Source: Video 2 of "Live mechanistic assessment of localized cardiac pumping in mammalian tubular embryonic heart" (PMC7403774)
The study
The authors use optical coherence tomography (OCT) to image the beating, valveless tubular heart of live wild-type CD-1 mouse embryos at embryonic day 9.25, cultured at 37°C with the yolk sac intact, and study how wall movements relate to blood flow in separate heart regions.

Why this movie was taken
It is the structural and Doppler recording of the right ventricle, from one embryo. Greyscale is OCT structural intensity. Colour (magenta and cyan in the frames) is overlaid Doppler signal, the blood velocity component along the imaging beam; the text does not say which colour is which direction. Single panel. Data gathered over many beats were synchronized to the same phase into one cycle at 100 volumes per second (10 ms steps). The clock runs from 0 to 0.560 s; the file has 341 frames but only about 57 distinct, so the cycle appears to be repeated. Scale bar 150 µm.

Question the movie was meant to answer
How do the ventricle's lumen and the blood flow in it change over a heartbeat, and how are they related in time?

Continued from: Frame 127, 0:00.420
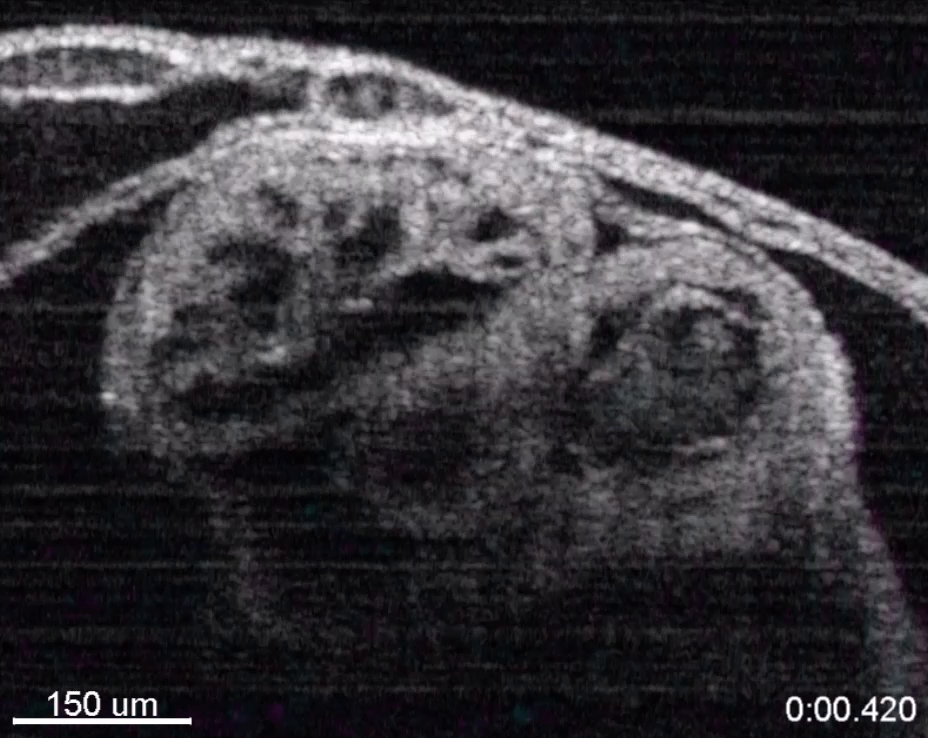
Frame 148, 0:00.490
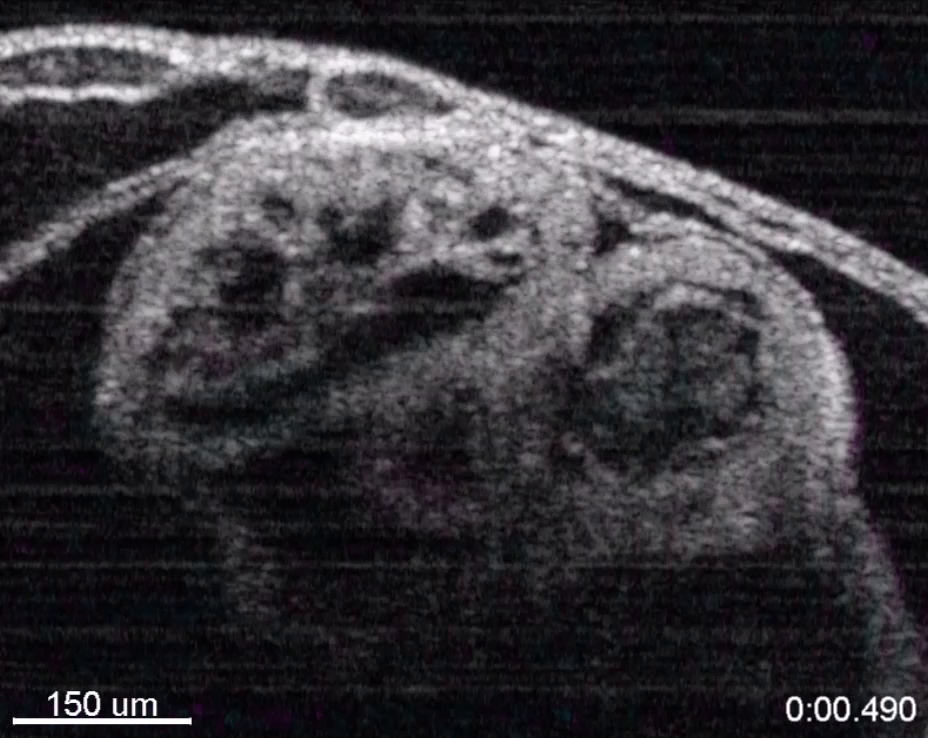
The ventricle probably goes from slow relaxation into its next filling phase. Until about 0.460 s its walls and pockets change only slowly and little Doppler signal appears. By 0.480 s a weak signal emerges in the grainy interior between the side-wall pocket and the oblique jelly band, strengthening and spreading by 0.490 s. Its sign is opposite to the faint signal in the neighbouring cavity, the same pairing seen at the start of the cycle, so it is probably the beginning of that filling stream.

The lower side wall bows slightly outward by 0.490 s, the chamber floor sinks a little, the grainy space broadens, and the side-wall pocket becomes smaller. Incoming blood stretching a relaxed wall and squeezing jelly would do this, and the wall's own recoil may help to draw it in; the heart moving as a whole could add to both shift and signal. A deeper region beyond the band gains the same sign and may be part of the inflow path, but no connection is visible.

The neighbouring cavity widens and becomes angular, with weak flow inside, while its superficial wall remains fully lifted. That segment seems to be at its fullest, just before any visible contraction.

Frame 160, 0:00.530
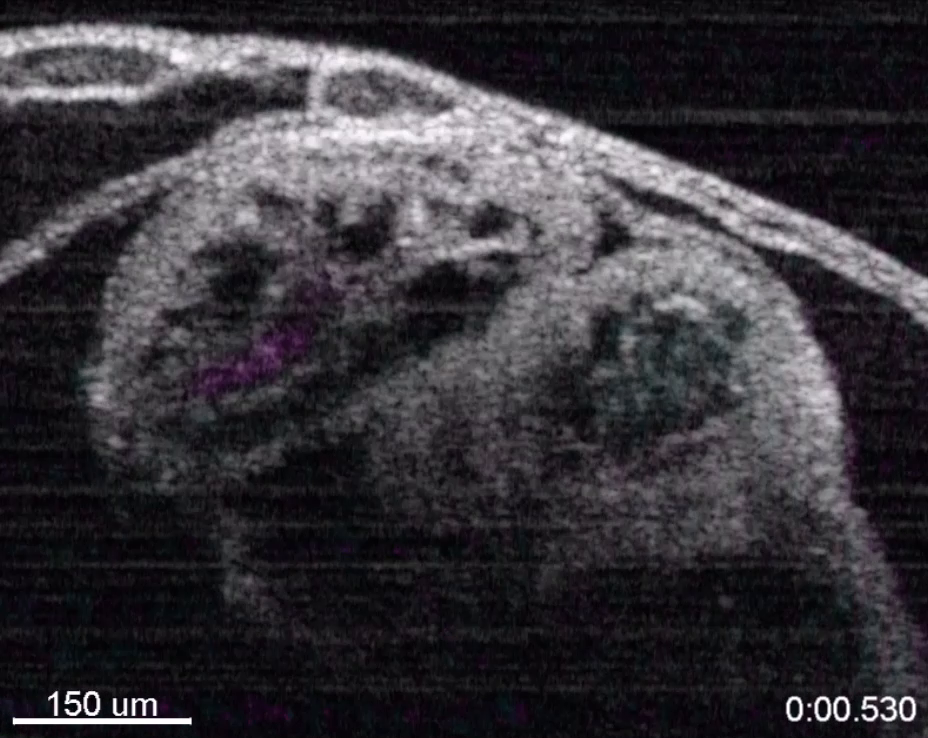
The ventricle is now filling faster, probably helped by contraction of the neighbouring segment. Its faint signal at 0.490 s gathers into a continuous oblique stream of the same sign, brightening steadily to 0.530 s and reaching toward the outer wall. The chamber widens with it: the side wall moves outward by about 5 µm, more near its lower end, and the floor beneath the oblique jelly band sinks by some 10 µm, with a faint Doppler sign that fits this deepening. Part of the inflow may therefore be drawn in by the ventricle's own expansion.

Meanwhile the neighbouring segment's cavity shrinks, its floor rises, its lining crumples and its wall looks thicker. From about 0.510 s its outer contour draws inward and the notch toward the ventricle deepens, so the myocardium is probably shortening. Opposite-sign signal grows across the cavity and briefly onto the wall, a mix of blood and tissue motion. This timing supports an upstream chamber, perhaps the left ventricle, pushing blood onward, though no connection is visible.

The deep signal fades by 0.530 s as the stream strengthens, weakening the idea that it marked the inflow path.

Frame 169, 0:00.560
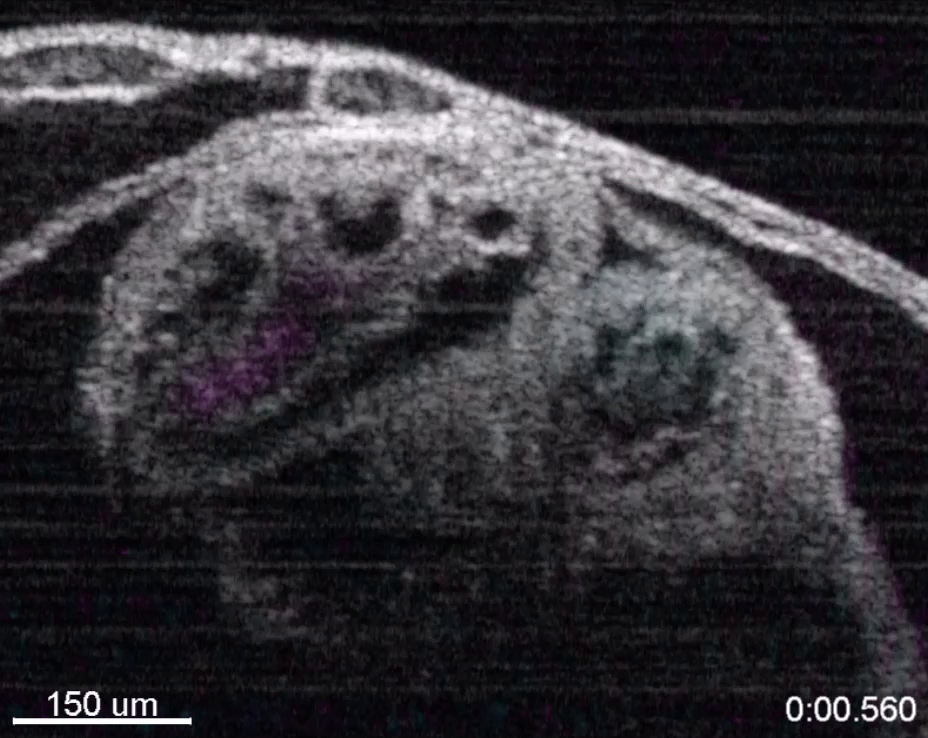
The ventricle is still filling as the cycle closes, while the neighbouring segment contracts harder. Its stream keeps one sign and broadens along the lumen but does not brighten further, so more blood seems to be moving without a higher velocity. The side wall bows outward by about 4 µm and the floor sinks further, as expected if a relaxed chamber is being stretched. The oblique jelly band looks darker and more continuous, so filling has not squeezed it shut.

The neighbour's cavity shrinks as its superficial wall moves inward and widens the gap to the overlying membrane. By 0.560 s that wall carries the cavity's Doppler sign, while faint opposite-sign signal lies near the floor, so the two sides are probably converging. Because the superficial wall is moving deeper, its sign probably means motion away from the surface; the ventricle's filling stream would then run toward its outer wall and the ejection jet away from it. The timing still fits an upstream pump, though no connection is visible.

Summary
The right ventricle is one stretch of a looped, valveless tube, so its blood follows pressure differences set by its own wall and its neighbours. Its filling stream probably begins at 0.480 s, just before the neighbouring segment visibly contracts (from about 0.510 s), and continues through the loop point (0.560 to 0.000 s) before dying by 0.040 s. Flow reverses at 0.050 s and becomes a strong jet, fastest near 0.100 s, where specks of Doppler wrap-around appear. The side wall moves outward until 0.090 to 0.100 s, so the jet's rise overlaps with late widening; its decline, from 0.120 s to its end by 0.190 s, accompanies closure of the lining and then the wall, so that part is probably ejection. The wall goes on contracting to about 0.300 s, with a weak opposite-sign signal inside (0.200 to 0.280 s). Then it relaxes slowly with little flow along the beam until 0.480 s. The neighbouring segment turns at 0.050 s and relaxes while the ventricle's jet runs; its wall starts inward about 0.16 s before the ventricle's does, as an upstream chamber, perhaps the left ventricle, would.

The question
The movie answers this partly. Flow timing is clear: a weak stream of one sign (0.480 to 0.030 s across the loop), a stronger opposite jet (0.050 to 0.170 s), a brief weak return signal, then little. The side wall is widest at 0.090 to 0.100 s and innermost at 0.290 to 0.310 s, about 40 µm apart, and starts outward from about 0.320 s, well before detectable filling. Flow along the beam therefore peaks when the outer contour is widest, and is gone before the wall is fully contracted. The flow channel, bounded by the lining, narrows earlier, from about 0.090 s to 0.170 s, and follows the jet's decline better than the outer wall does. Filling while the wall is already widening fits both suction by the ventricle and a push from the neighbour. Lumen volume is not measured, and its edge is hard to tell from trabeculae and jelly. One plane and one velocity component cannot give volume, flow path or the exact switch to ejection.

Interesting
1. From 0.080 to 0.160 s, the dark pockets enlarge and the flow channel narrows while the outer contour has moved little. Cardiac jelly may convert small wall shortening into larger lumen closure, as its known thickening in systole suggests (PMC6463132). Moderately sure; motion through the plane could mimic it. Test by segmenting wall, jelly and lumen in the 4D data, with and without hyaluronidase.

2. The weak pulse at 0.200 to 0.280 s has the filling stream's sign but comes while the wall is still moving inward and the strands inside are rising toward the surface. Early suction is therefore unlikely; tissue motion probably explains at least part, with residual blood or backflow possibly adding. Moderately sure of the timing, unsure of the mixture. Test by tracking blood cells and subtracting tissue velocity, and by measuring outflow-tract flow at the same phase.

3. The neighbouring cavity's lining rounds, folds and rounds again between 0.280 and 0.420 s, while its superficial wall shifts by only about 4 µm. A slack endocardium may follow local pressure through soft jelly. Moderately sure of the shape change, unsure of its cause. Test with labelled endocardium and altered jelly stiffness or blood volume.

